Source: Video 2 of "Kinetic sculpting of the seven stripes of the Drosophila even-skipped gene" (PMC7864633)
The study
The authors film transcription of the even-skipped (eve) gene in living Drosophila melanogaster embryos, nucleus by nucleus, and develop tools to describe how transcriptional activity varies over time and space.

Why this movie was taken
It is one of 11 datasets used for quantitative analysis, each covering part of the anterior-posterior axis. The embryo carries one paternal copy of an eve BAC transgene whose coding region is replaced by 24 MS2 stem loops and the yellow gene; there is no other treatment. Red is histone-RFP, marking nuclei/chromatin. Green is MCP-GFP, which binds the MS2 loops in RNA; nascent transcripts at the transgene can appear as green spots, over unbound MCP-GFP background. Single panel, maximum projection of 21 confocal planes 0.5 µm apart, 63x objective, one stack every 16.8 s. The long image axis runs roughly along the anterior-posterior axis; which end is anterior is not labelled. The printed clock gives minutes of nuclear cycle 14 (nc14), from 0.00 to 49.59. Scale bar 10 µm.

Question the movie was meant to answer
When, where and in which nuclei is the eve reporter transcribed during nc14, and how does this change over time?

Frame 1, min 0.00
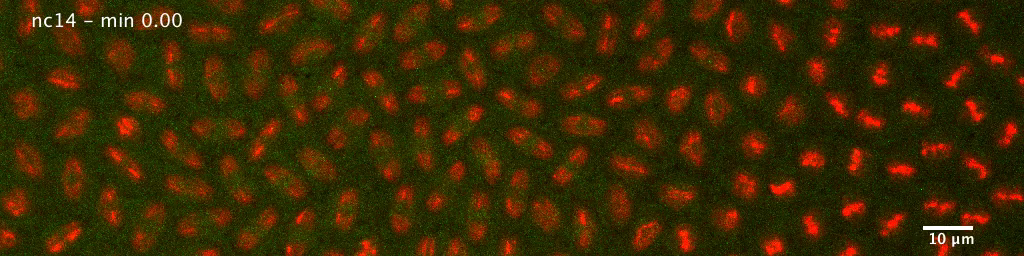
The system is a syncytial *Drosophila* embryo, in which nuclei share one cytoplasm beneath the surface and will be enclosed by membranes only during nc14. From other work, maternal and gap transcription factors act on separate eve enhancers to turn broad early expression into seven stripes that help set up segmentation. The paternal transgene reads out this control: as polymerases transcribe the MS2 loops, MCP-GFP should gather on the nascent RNA as usually one spot per nucleus, its brightness roughly tracking how many polymerases are engaged. The movie thus asks which nuclei transcribe, when and how steadily.

At this moment the nuclei are completing the thirteenth division, and not in unison. At the later-dividing end, histone-RFP marks compact, bright bars of chromosomes, in metaphase or just entering anaphase. Across the rest of the field the sister sets are separating in anaphase, as ovals edged by chromatin or closely paired masses. They are furthest apart, about 5–6 µm, some 40–100 µm from the earlier-dividing end; at that end itself some have barely split, so the lead of the mitotic wave lies slightly inside the field. Graded Cdk1 activity probably sets this wave. No convincing transcription spot is visible, as expected when condensed chromosomes silence transcription. MCP-GFP is diffuse, slightly stronger between and around separating sisters, probably filling the spindle region.

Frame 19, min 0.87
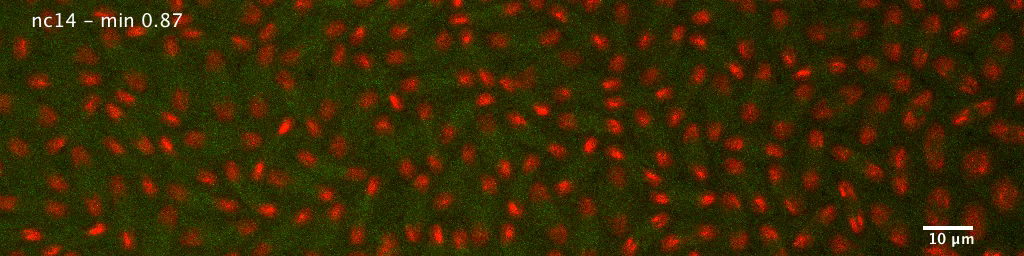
The anaphase wave sweeps through the late-dividing end, so almost every nucleus in view has now split its chromosomes. There, histone-RFP plates that were still in metaphase opened into ovals edged by two chromatin sets and then resolved into separate daughters, crossing roughly 60 µm in under a minute. Only a few unresolved pairs remain at the extreme end. Such speed fits Cdk1 inactivation and APC/C-driven cohesin cleavage spreading through shared cytoplasm, though neither is imaged here.

Ahead of them, sister sets have moved well apart as compact telophase masses, nearly doubling chromatin density, probably through spindle elongation. The earlier-dividing end, where some pairs had barely split at the start, has caught up with the region just inside it. MCP-GFP forms faint streaks between some separating sisters, again marking the spindle region rather than resumed nuclear import. No convincing transcription spots appear, consistent with chromatin still too condensed for eve to restart.

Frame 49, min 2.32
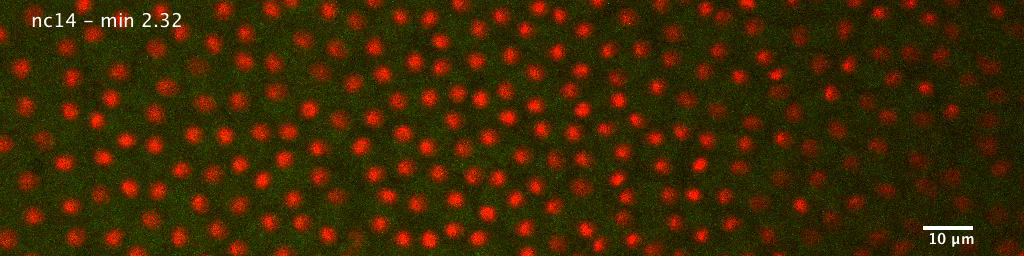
The nuclei are leaving mitosis and re-forming as interphase nuclei. Elongated telophase plates tighten into small, dense balls by about min 1.5, then become rounder and less compact, sooner toward the earlier-dividing end. By min 2.3 many nuclei there are wider, and histone-RFP no longer shows paired anaphase sets. Falling Cdk1 activity probably allows chromatin to decondense and the envelope to re-form, though neither is labelled. At the late-dividing end, nuclei look fainter, perhaps because they lie deeper, so I would not read that as faster decondensation.

Sisters spread into a more even array, and nuclei drift toward the earlier-dividing end, by about 7 µm just beyond mid-field but only about 2–4 µm at the two ends. In other syncytial embryos, collective nuclear movement along the long axis follows the anaphase wave [PMC3813724]. Microtubule asters pushing nuclei apart and cortical flow after mitosis could drive it; stage drift alone would not be so uneven.

The MCP-GFP streaks fade, supporting spindle-associated signal and its loss as spindles disassemble. No persistent MCP-GFP spot appears, so eve reporter transcription is not yet detectable.

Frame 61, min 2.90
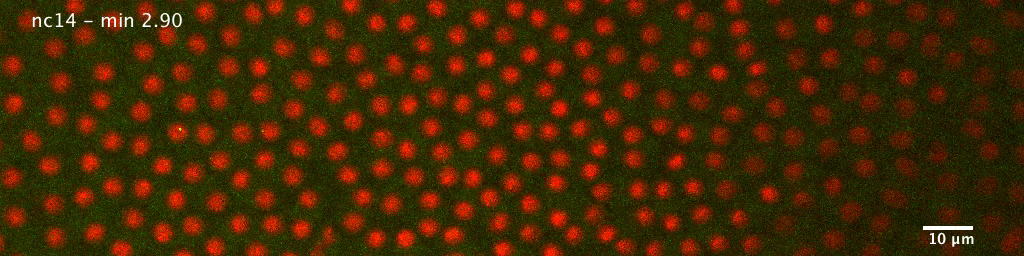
The eve reporter is probably switching on now, in a few nuclei toward the earlier-dividing end. One nucleus gains a faint MCP-GFP spot at about min 2.6 that persists and brightens by 2.9, as expected if more polymerases carry MS2-tagged nascent RNA. A fainter spot has appeared beside a second nucleus a short distance away. A mid-field speck seen only at 2.6 doesn't qualify. These nuclei left mitosis first, so their earlier decondensation may explain the lead, though regional activators could too; two spots can't separate these or reveal stripes.

Chromatin continues to decondense: toward the late-dividing side, the last small, intense histone-RFP masses become rounder, wider and dimmer, so nuclei are becoming more alike.

Nuclei keep moving toward the earlier-dividing end, about 5 µm just beyond mid-field but nearer 2 µm at both ends. Uniform stage drift cannot produce that difference, so post-mitotic cortical or cytoplasmic flow probably contributes.

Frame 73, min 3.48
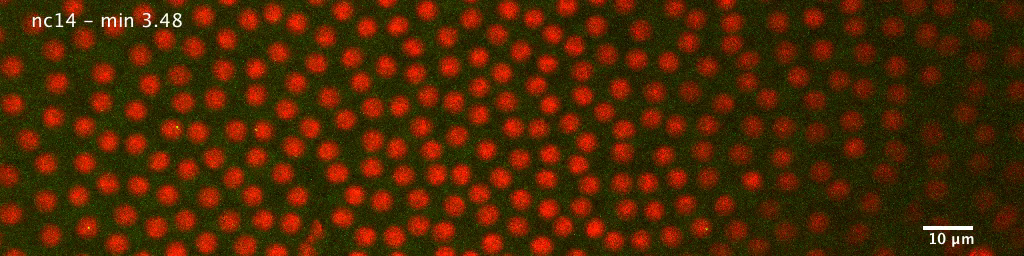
The nuclei are settling into interphase, and eve reporter transcription is probably starting in a few more of them. The MCP-GFP spots in both early-activating nuclei persist as the nuclei shift, so the fainter second one now also counts as likely nascent RNA. At min 3.48 two candidates join them, one nearer the earlier-dividing end and one well past mid-field. If the latter persists, leaving mitosis first cannot alone explain which nuclei start. Onset so sparse, with most neighbours still silent, suggests that each promoter fires stochastically after mitosis. No stripe can be inferred.

Mid-field nuclei widen by roughly 10%, and their histone-RFP becomes more even as the last compact masses loosen. The label does not dim as they swell, so histone import may accompany decondensation, although a focus change could contribute.

Flow toward the earlier-dividing end is fading: nuclei just beyond mid-field move about 2 µm by min 3.19, then about 1 µm or less, as expected for a transient post-mitotic flow.

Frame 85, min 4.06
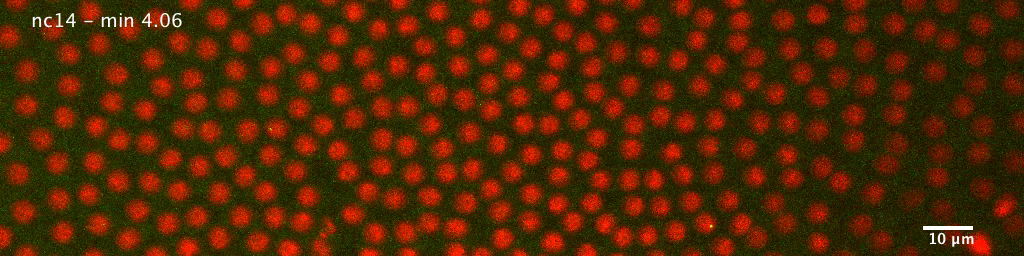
The eve reporter stays active in only a few nuclei, and its output is uneven. MCP-GFP brightens over successive frames in the active nucleus well past mid-field, so that candidate now counts as transcribing, with more polymerases probably loading. This weakens the idea that early exit from mitosis alone sets who starts. The candidate nearest the earlier-dividing end peaks, then fades. The second early nucleus dips and recovers, while the first loses its spot by min 3.77 and stays dark. Its spot lasted barely a minute, and a polymerase probably needs longer to traverse the reporter, so a few polymerases near the detection limit may explain the loss better than a completed burst.

The nuclei now flow back toward the later-dividing end, by about 2.5 µm at the earlier-dividing end, 1 µm around the far active nucleus and almost nothing beyond. The slowing I called fading was therefore a turnaround. The gradient argues against stage drift alone; elastic recoil of the cortex is plausible.

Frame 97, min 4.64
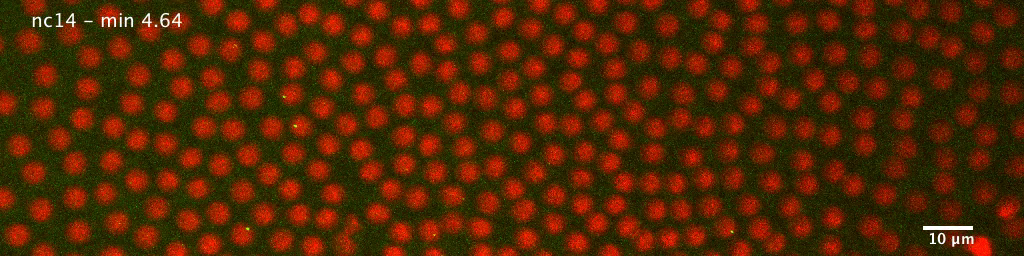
The eve reporter is being switched on in more nuclei, while individual nuclei rise and fall independently. The second early nucleus strengthens its MCP-GFP spot through min 4.64, so more polymerases are probably engaged. A nucleus nearer the earlier-dividing end gains a spot at 4.35 that persists and brightens. At 4.64 a bright spot appears in a close neighbour of the second early nucleus, and a weaker one before mid-field; both need confirmation. Meanwhile the far active nucleus dims, so loading there has probably slowed. The brightest spots lie within about 10 µm along the axis, which may hint at regional bias but is too few for a stripe.

Nuclei still swell slightly as their histone-RFP spreads and dims, consistent with continuing decondensation.

The return flow speeds up and reaches past mid-field. Nuclei move roughly 4–5 µm over most of the field, somewhat less at the earlier-dividing end and almost nothing at the late-dividing end, so they are being packed slightly closer there. This gradient still favours cortical recoil or cytoplasmic flow over stage drift alone.

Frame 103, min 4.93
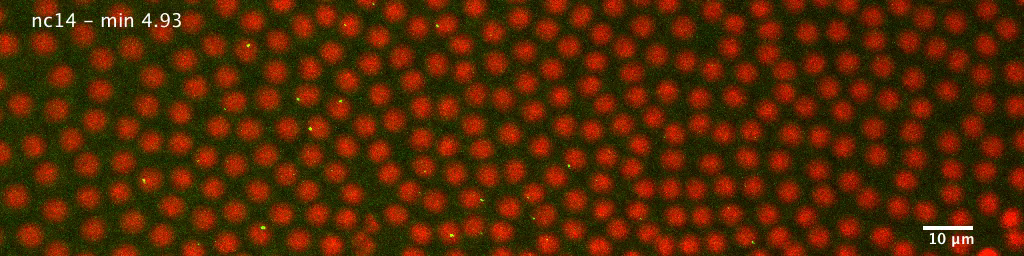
The eve reporter is now switching on in many nuclei at once, raising the number with MCP-GFP spots from about 10 to nearly 30 in under 20 s. The candidate beside the second early nucleus and the one before mid-field both persist, the latter brighter, so both now count as transcribing. A previously silent neighbour of the bright pair gains a clear spot, and fainter candidates appear from the earlier-dividing quarter of the field to well past mid-field. The far active nucleus stays weak. This wave probably reflects many promoters passing a shared post-mitotic delay, each with its own random lag. Late-end nuclei come into better focus in this frame, but mid-field histone-RFP barely changes, so focus does not explain the mid-field onsets.

Active nuclei span about 120 µm with silent ones between them, so my hint of a 10 µm regional bias no longer holds. This fits broad early eve activation, not a stripe. Few spots lie at either end; because the earlier-dividing end is also sparse, mitotic timing alone cannot set the pattern.

The return flow quickens to about 3–4 µm over most of the field but stays under 2 µm at the late-dividing end, so nuclei there are still being compressed.

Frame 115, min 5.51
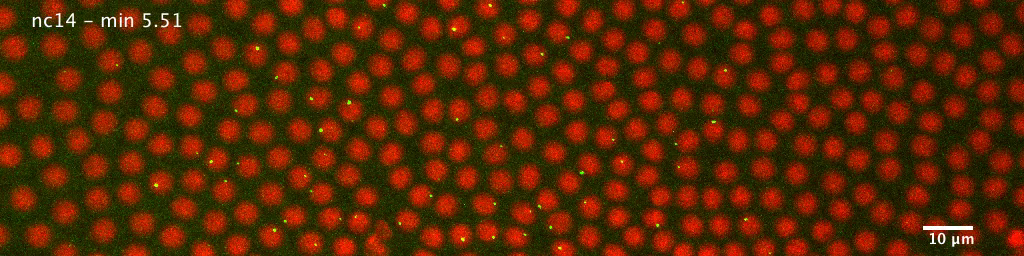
The eve reporter is being recruited across a broad stretch of nuclei, and the wave of onsets continues. Nuclei with MCP-GFP spots rise from nearly 30 to about 55 in 35 s, and most earlier ones persist, so new starts far outnumber losses. Several spots that were faint or absent, especially past mid-field, also brighten over successive frames, as expected while polymerases fill the gene after initiation; one nucleus beside the bright pair weakens.

New spots mostly fill gaps among nuclei that were already active, but a few appear in the 30 µm nearest the earlier-dividing end, so promoters there can fire too. The last 50 µm or so at the late-dividing end stays nearly silent despite decondensed chromatin, so missing activators, repression or simply later mitotic exit could explain it. No stripe is resolved.

The return flow slows to about 1 µm per frame and becomes more uniform, so compression is nearly over. At the late-dividing end nuclei now shift mainly sideways, by about 3 µm in total, suggesting that cortical relaxation has turned there.

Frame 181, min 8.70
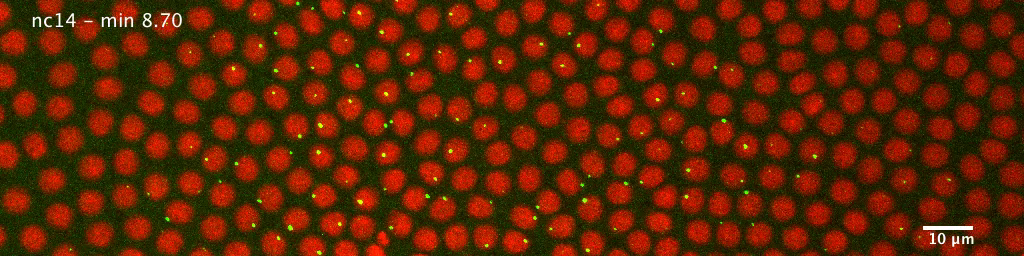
The eve reporter is moving from scattered onset to sustained activity across a broad middle region. Active nuclei roughly double over about 3 min, and many MCP-GFP spots strengthen, as expected when polymerases load faster than transcripts are released. Growth is slower than in the 35 s burst of onsets, probably because fewer ready promoters remain silent. Even here, silent nuclei sit beside bright ones, so random promoter switching or lag still matters, and no stripes are resolved.

The late-dividing end is no longer nearly silent: one nucleus switches on by 6.38, another appears faintly at 7.54 and brightens by 8.12, and several others follow. Its promoters are therefore at least partly competent, favouring delayed or infrequent activation over complete repression. In the 30 µm nearest the earlier-dividing end only a few nuclei fire. One about 22 µm in is active from 5.5 to about 8 min and then falls silent, and another near 25 µm weakens after about 7 min. Those promoters can start but rarely keep going despite early mitotic exit, so regional regulation is likely there.

Nuclei widen slightly. The late-dividing end drifts about 2.5 µm outward and the opposite end about 1 µm, so compression is relaxing.

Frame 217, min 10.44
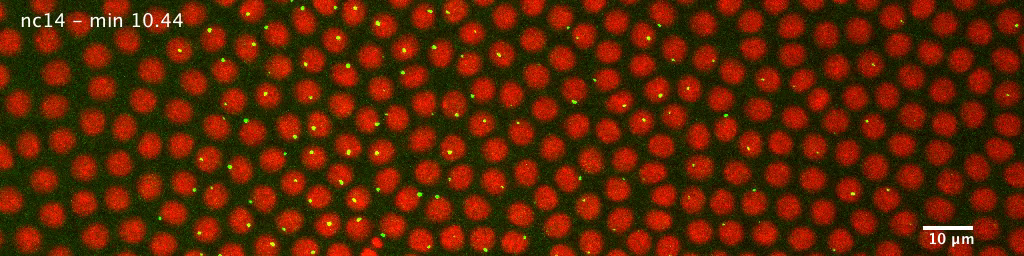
The eve reporter's activity is becoming uneven: nuclei between roughly 35 and 90 µm from the earlier-dividing end stay densely active, while many at and just past mid-field weaken or fall silent. A group there with strong MCP-GFP spots at 8.70 loses them gradually, as expected if initiation slows and engaged polymerases run off. My "sustained activity" therefore fits mainly the denser zone. Regional repression or loss of early activation could explain this, but so could many bursts ending; no clear stripe is resolved.

Near the dense zone's outer border, recruitment continues. One dark nucleus gains a faint spot at 8.99 that brightens over the next minute, two weak neighbours strengthen, and two more start near 10.15. Another loses its spot by 8.99, so promoters still switch individually. Nearly all the remaining weak spots in the outermost 30 µm fade, leaving it almost dark and again pointing to regional control there.

Scattered onsets continue toward the late-dividing end. Nuclei at both ends move outward by 1–2 µm while the middle barely shifts, so compression is still relaxing.

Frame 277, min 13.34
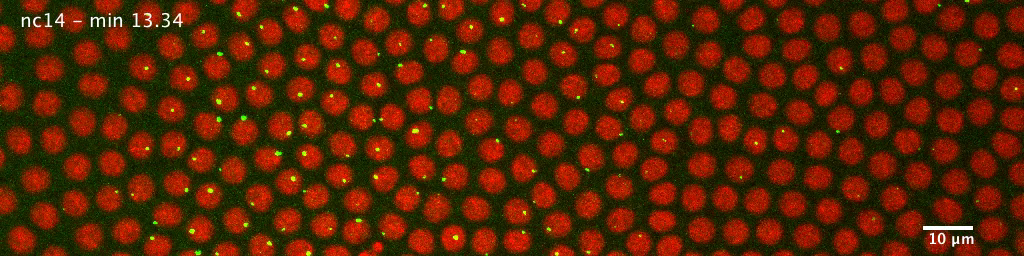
The eve reporter's active zone is spreading toward the earlier-dividing end while activity thins past mid-field, so expression is being redistributed rather than simply rising. At the outer border, a nucleus dark at 10.44 gains an MCP-GFP spot by about 12.8 that strengthens by 13.34, and several neighbours also switch on. This moves the border outward by perhaps 10 µm, whereas the nuclei drift only about 2 µm, so new initiation, not tissue movement, explains it. One outer nucleus that fell silent around 11 min fires again from about 12.2, so the silence there was partly a pause; only the last 20 µm or so now stays essentially silent, apart from one faint candidate at its edge.

The dense zone persists, probably because its promoters keep reinitiating. Just past mid-field, several previously active nuclei go dark, and a pair nearer the late-dividing end fades between about 11 and 13 min, as expected when loading stops and polymerases run off. Scattered onsets elsewhere argue against complete shutdown. Early activation yielding to stripe-specific control could produce this pattern, but no separate stripes are resolved yet.

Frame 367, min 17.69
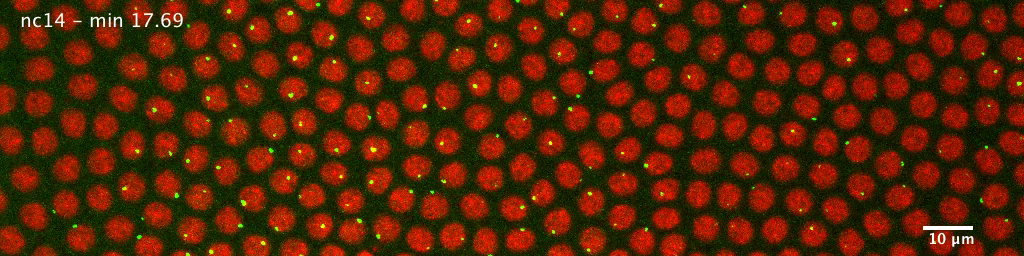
The eve promoters in the dense zone are bursting, with neighbouring nuclei out of phase. One nucleus, dark at 13.34, gains an MCP-GFP spot by 13.92, peaks around 15–16 min and is almost dark by 17.69. Two neighbours lose their spots by about 16–17 min and regain them by 17.69. This directly supports reinitiation: promoters probably switch loading off, engaged polymerases run off, and loading resumes. Nuclei so close together should share similar regulators, so local random switching probably sets the timing. Several of the zone's strongest spots weaken, so it stands out less.

Toward the late-dividing end, recruitment outpaces loss: active nuclei roughly double, many with weak spots, so the earlier thinning past mid-field was not a lasting withdrawal toward the opposite end. At the outer border, a spot persists about 10 µm from the earlier-dividing end, confirming activity within the zone I called silent, although most nuclei there stay dark. Activity is broad, with no clear stripes.

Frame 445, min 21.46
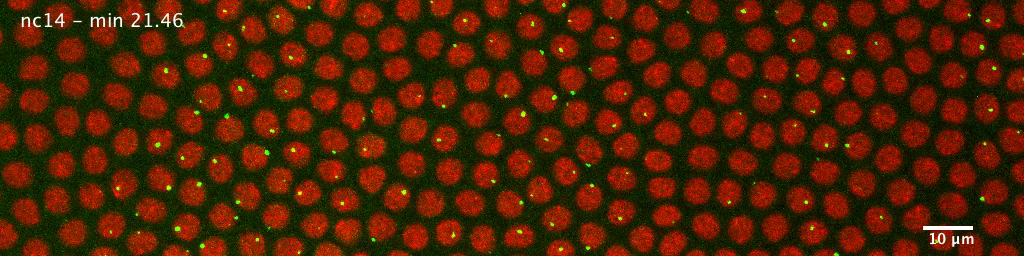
The eve reporter's broad activity is beginning to break into separate patches, through losses in some regions and gains in others. In the inner half of the dense zone, roughly 60–90 µm from the earlier-dividing end, many strong MCP-GFP spots weaken or vanish, while its outer half stays active. Past mid-field a stretch becomes sparse, but spots brighten in clusters beyond it and near the late-dividing edge. Selective repression alongside renewed stripe-enhancer activation would fit; these may be early stripes, though the gaps are incomplete and could partly be burst timing.

The outer border pulls back. The two outermost active nuclei fade, one by 18.85 and the other more gradually, so the activity I called confirmed there was only transient. Just inside, a bright spot holds until about 19.4, then disappears by 21.46; its neighbour dims and recovers, and another nucleus fires briefly, peaking near 20.0. The nuclei barely move, so changes in promoter loading, not tissue flow, probably reshape the border, nucleus by nucleus.

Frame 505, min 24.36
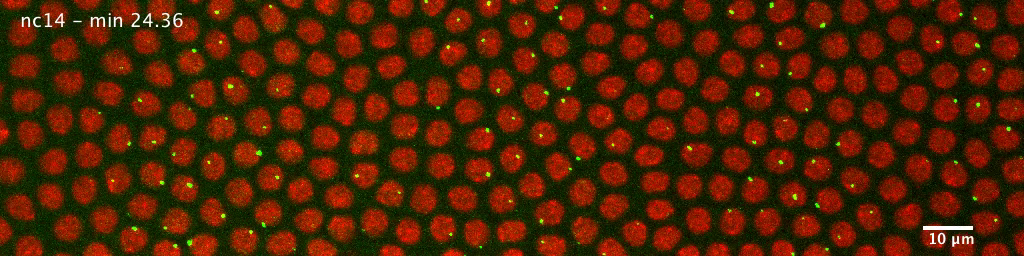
The eve reporter is resolving into bands: the patches I called possible early stripes have persisted and now look more convincing. The inner half of the former dense zone, roughly 60–85 µm from the earlier-dividing end, is now nearly silent as most of its remaining MCP-GFP spots disappear, and the sparse stretch past mid-field stays so. Active nuclei concentrate in the outer zone, around mid-field, and in clusters toward the late-dividing end. Nuclei shift only about 2 µm, fairly uniformly, so promoter activity rather than sorting of nuclei shapes the bands. Repressors limiting stripe enhancers would explain this, though none is imaged.

Within the mid-field band, promoters still act individually. One strong spot declines by min 22.91 and stays weak, a neighbour's vanishes by 23.78, while another brightens and holds; a fourth weakens, then recovers. Bands therefore probably reflect the regional likelihood of bursting, not synchronous firing.

The outer border stops retreating, as two nuclei there gain spots.

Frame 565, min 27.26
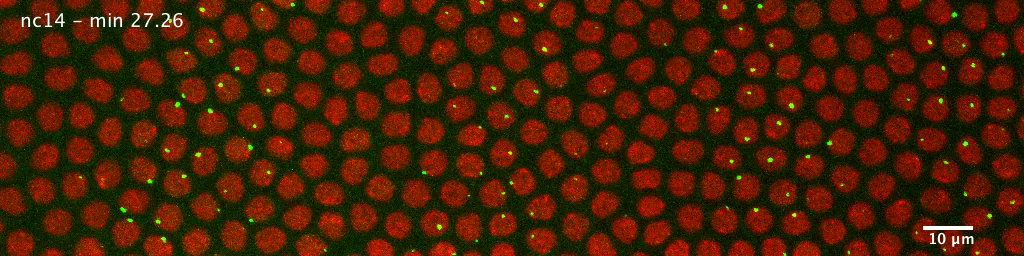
The eve pattern is sharpening into four bands, mainly because promoters between them fall silent, so I would now call them emerging stripes. Around 55–80 µm from the earlier-dividing end, one nucleus's MCP-GFP spot weakens from min 24.36, is faint by 25.81 and gone by 26.10; its neighbour's disappears by 25.81, and neither restarts by 27.26. This gradual decline fits polymerases running off after loading stops, probably because repressors keep these promoters off, although three minutes cannot exclude a long pause. The mid-field band also narrows as most spots on its later-dividing flank are lost.

Gains matter too. Near the late-dividing end more nuclei acquire spots, making a fourth band distinguishable from the cluster next to it across a thin, sparse gap. Nuclei move only about 2 µm together, again pointing to promoter control. Some silent nuclei remain within every band, and at the outer border one nucleus starts by about 25.2 while its neighbour stops, so individual bursting continues inside the emerging stripes.

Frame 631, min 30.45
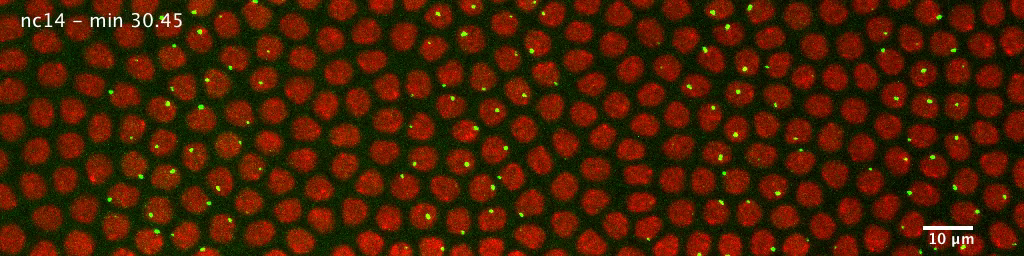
The eve pattern keeps its four emerging stripes, but some promoters at the stripe edges are changing state. On the mid-field band's earlier-dividing flank, one nucleus holds a strong MCP-GFP spot from 27.84. A neighbour gains a faint spot at 29.87 that brightens by 30.45, as expected while polymerases fill the gene. A third nucleus has only a faint spot at 30.45 and needs confirmation. Beside them, nuclei in the gap stay dark throughout, so the silence I worried might be a long pause now looks more like sustained repression, though loss of activator input could also explain it.

The third band gains at least one nucleus on its earlier-dividing flank, while strong spots on its later-dividing flank weaken or vanish, clearing the gap before the fourth. Together with the mid-field band's earlier losses, this hints that both bands are shifting by about one nucleus. Nuclei drift the same way by only 2–3 µm together, so promoters switching on and off would drive the shift, probably as regulator boundaries move; edge bursting remains an alternative.

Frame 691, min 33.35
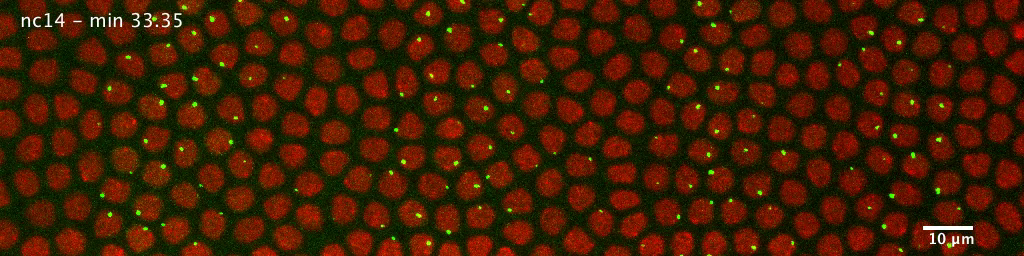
The emerging stripes persist, and promoter switching at their flanks strengthens the idea that they are shifting toward the earlier-dividing end. The fourth band now shows this too. On its later-dividing flank, one nucleus's MCP-GFP spot fades by min 31.32, is gone by 31.90 and does not return, while a neighbour dims steadily to a faint spot, as expected when initiation slows and engaged polymerases run off. Deeper inside the band, a weak nucleus strengthens while several others stay bright, so this is not a general shutdown.

On the mid-field band's earlier-dividing flank, a previously weak nucleus becomes bright by about 32.2, and the third band also appears to gain an active nucleus on that side. Nuclei drift the same way by about 1–3 µm, but carry their silent or active promoters with them, so drift alone cannot explain these changes. Moving repressor boundaries would fit, although one fading nucleus on the fourth band's earlier-dividing side shows that individual bursting still blurs the edge.

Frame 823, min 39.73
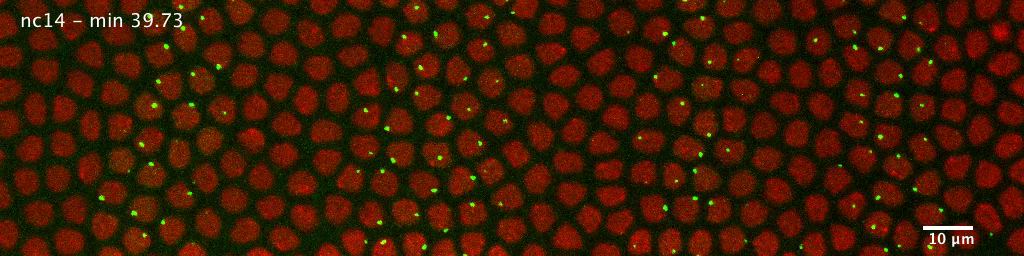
The emerging stripes are narrowing and moving toward the earlier-dividing end, chiefly as promoters on their later-dividing flanks fall silent. The outermost band loses about half its active nuclei there, and the mid-field and third bands a quarter to a third, while the latter two keep or gain active nuclei on the opposite flank, leaving cleaner gaps. Those two bands move about 5–6 µm, of which the nuclei themselves drift 2–3 µm, so advancing repressor boundaries would explain only part. The fourth band moves about 3 µm, no more than its nuclei.

The fourth band's later-dividing flank instead shows bursting without net loss. Two adjacent bright nuclei fade to near-dark by 35.4–36.5 min, then regain modest spots by 37.4, so regulators there still permit initiation. Just outside, one silent nucleus fires from 34.2 to about 37, while another is active at 36.5, peaks near 37.4 and is almost dark by 39.73. A lower burst probability at the edge fits better than a sharp on/off boundary, so the losses I cited earlier on this flank were weaker evidence for a shift than I implied.

Diffuse MCP-GFP now also makes several outermost-stripe nuclei brighter than gap nuclei, perhaps because released reporter RNA stays in the nucleus and binds it.

